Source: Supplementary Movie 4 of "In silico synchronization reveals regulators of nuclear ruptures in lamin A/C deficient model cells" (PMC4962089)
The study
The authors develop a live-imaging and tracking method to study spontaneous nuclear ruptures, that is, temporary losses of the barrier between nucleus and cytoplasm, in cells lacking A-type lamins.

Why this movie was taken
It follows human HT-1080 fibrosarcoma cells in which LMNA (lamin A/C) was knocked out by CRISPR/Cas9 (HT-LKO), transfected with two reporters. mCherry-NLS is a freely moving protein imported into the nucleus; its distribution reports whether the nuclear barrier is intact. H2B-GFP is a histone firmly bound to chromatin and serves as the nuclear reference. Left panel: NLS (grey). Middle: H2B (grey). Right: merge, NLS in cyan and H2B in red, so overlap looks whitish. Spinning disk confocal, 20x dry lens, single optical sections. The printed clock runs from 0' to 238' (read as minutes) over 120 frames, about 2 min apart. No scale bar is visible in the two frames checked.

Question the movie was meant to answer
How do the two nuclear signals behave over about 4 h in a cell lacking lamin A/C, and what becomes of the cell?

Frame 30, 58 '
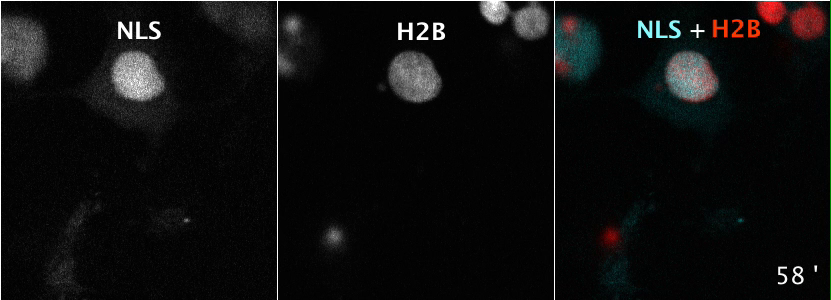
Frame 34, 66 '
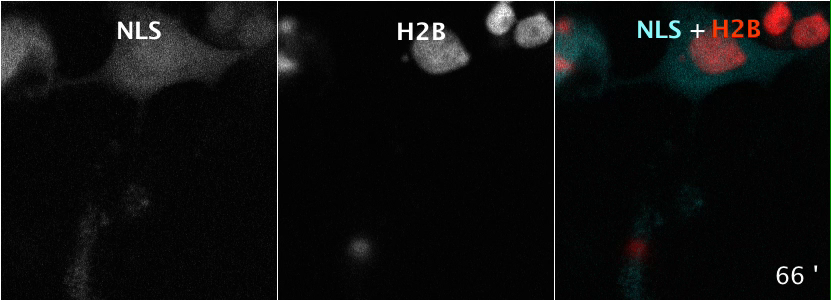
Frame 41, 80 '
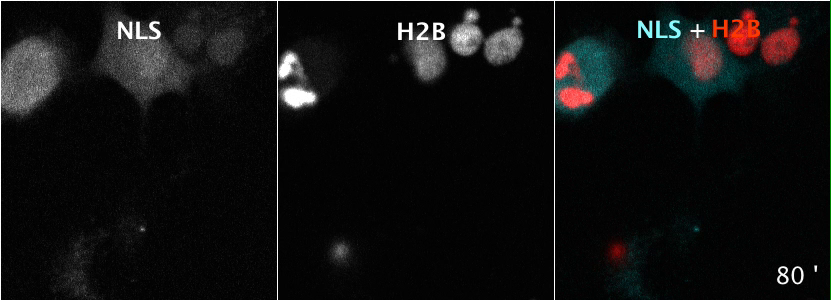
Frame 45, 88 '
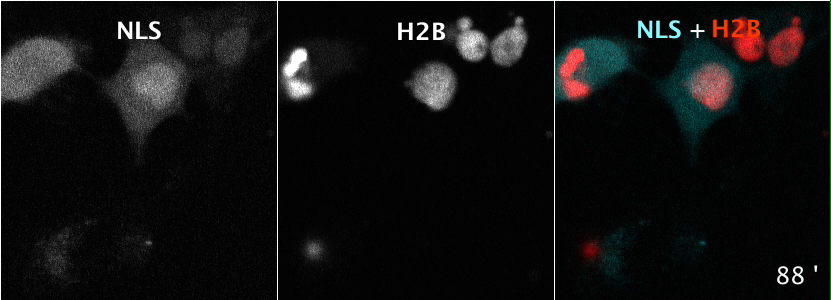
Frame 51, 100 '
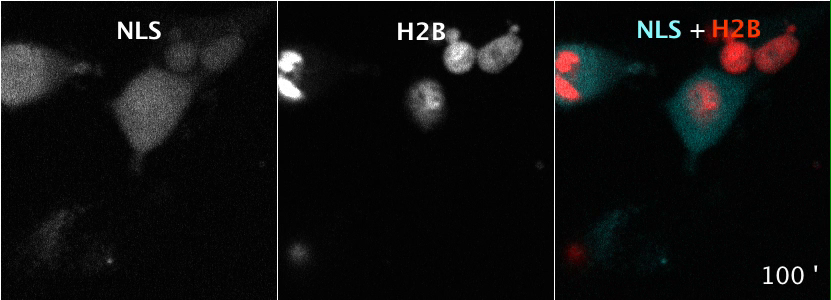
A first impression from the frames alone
Spontaneous rupture falls about 35 minutes before mitotic barrier loss, and the cell still enters mitosis. Seen: NLS spills at 62-64' while H2B keeps an interphase nucleus, partly returns by 92-94', disperses again from about 96', and H2B forms a plate by 116-120'. Known: entry into mitosis depends on cyclin B-CDK1 and its regulators being kept in the right compartments, and G2/prophase cells begin to retract and round. Inference: either late-G2 contraction and a large G2 nucleus made rupture more likely, or mixing of nuclear and cytoplasmic regulators advanced entry, or the timing is chance. At least, the rupture did not impose a long G2 delay.

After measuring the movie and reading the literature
Leaky nucleus partly recovers, then the cell divides
In one cancer cell lacking lamin A/C, the nucleus sprang a leak about 36 minutes before the nuclear envelope broke down for division, regained only part of its lost signal, and the cell still divided into two daughters with working nuclei; the source paper already shows this sequence, and one selected cell cannot say whether the timing means anything.

The needed tests could not be run: a rupture rate aligned to mitosis in many HT-LKO cells, and matched unruptured cells with a cycle marker. What follows rests on 1 cell in 1 movie.

The observation stands. The nucleus holds the NLS reporter for an hour (N/C 5.64 ± 0.38), then loses it within two frames: 5.08 at 60', 2.08 at 62', 1.31 at 64'. Nuclear H2B does not move (100, 98, 99) and cytoplasmic NLS nearly doubles. The cell stays spread with an interphase-like nucleus. NLS then returns in part, to N/C 1.92 at 92'. That is about 45% of the lost NLS/H2B, but only about 16% of the lost N/C, so the barrier is not shown to be fully resealed. N/C falls again from 96' to 0.98 at 104', about 36 min after the first loss.

Fine H2B texture stays at its earlier level to 90' and rises from 92', with a dent at 92-96'. This favours rupture first and mitotic breakdown second. Measurements that lean the other way are a coarse H2B rise from 82', a whole-nucleus variation rising from 68' (affected by edges and label), and a nucleus about 20% smaller after rupture. S3, a rupture without mitosis, shrinks by about 11% with texture unchanged. Chromosomes separate at about 134-136' and both daughters regain nuclear NLS.

The interpretation cannot be decided. None of 3 other movies repeats the sequence, but they are mouse cells. With up to 40% of HT-LKO cells rupturing in 3 h, a constant rate puts a rupture in roughly 6-10% of 36-min windows, and this cell was presented to show survival; chance is sufficient. Late-G2 fragility is reasonable from other systems, but this nucleus was not enlarged and the cell not rounded. Hastened entry has only the order of events. 'No long G2 delay' means that one cell, perhaps already committed, entered mitosis.

The source paper shows this same cell in Suppl. Fig. S3a as dividing after a rupture. What remains is an interval, an incomplete recovery in keeping with the reported half-time of 23 ± 30 min, and the texture order. The finding is real, ordinary and already shown; it prompts a cycle-resolved count but is not evidence for one.

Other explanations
(1) Late G2 makes the nucleus rupture-prone, about 0.20. For: larger nuclear shape fluctuations in late G2 and early prophase (PMC10338514); G2 cells over-represented among stress-damaged nuclei in U251 (PMC10329659); a shoulder on the nucleus just before rupture. Against: area was not larger before rupture (2,210-2,530 px at 46-60', 2,410-2,690 px at 0-24'); cell spread, not rounded; 1 cell. Cause untested.
(2) Mixing of regulators hastened mitosis, about 0.05. For: order of events; cyclin B1 entry into the nucleus linked to mitotic entry (PMC13434721). Against: fine texture flat for about 30 min after mixing; no unruptured comparison; no mitosis after rupture in S1 and S3 (2 of 2 cells, another cell type).
(3) First loss is already a stuttering mitotic breakdown, about 0.04. For: coarse H2B rise from 82', smaller nucleus, barrier never shown to be fully resealed (N/C regained only about 16%). Against: spread cell, interphase-like nucleus, N/C rise to 1.92 with falling cytoplasmic signal, fine texture unchanged to 90'.
(4) Artefact, about 0.01. Against: H2B constant across the step while ring NLS nearly doubles.

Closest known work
Nearest: PMC4962089 (opened), the same cell and same sequence; what is left is only a measured interval, the incomplete recovery, and the order of fine chromatin texture, in 1 cell. PMC10329659 (opened at passages): G2 cells are about doubled among cells with gammaH2AX at deformed nuclei under Transwell stress and G1 cells are more resistant; induced stress, damage readout, no timing to mitosis. PMC10338514 (opened at passages): inward fluctuations rise in late G2 and early prophase; a rupture-prone state is speculated; no temporary rupture. PMC13434721 (opened at passages): envelope tension, cyclin B1 entry and mitotic entry; no rupture in the passages read. PMC7529418 (opened at passages): review of ruptures in lamin deficiency, nothing on timing before mitosis in the passages read. PMC6683732: not in the open collection, not read.

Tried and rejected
Artefact of focus or bleaching at 62': rejected by constant H2B. Enlarged nucleus before rupture: not found. Condensation already visible at rupture: not found in fine texture, although coarse heterogeneity rises from 82' and the label limits frames 31-43. Positive control for texture: it detects mitotic condensation in this cell; in S3 it stays about 0.10-0.11 through a rupture without mitosis. Whole-nucleus H2B variation rising from 68' goes against a late start of condensation; I gave it little weight because it includes edges, label overlap and focus. NLS/H2B after 96' is not used, since H2B leaves focus. Track areas at 154-180' are not used (jumps or merges between daughters). A small H2B spot beside the nucleus before rupture was not analysed. The neighbouring mitotic cell is partly out of frame, so it gives no pre-mitotic history.

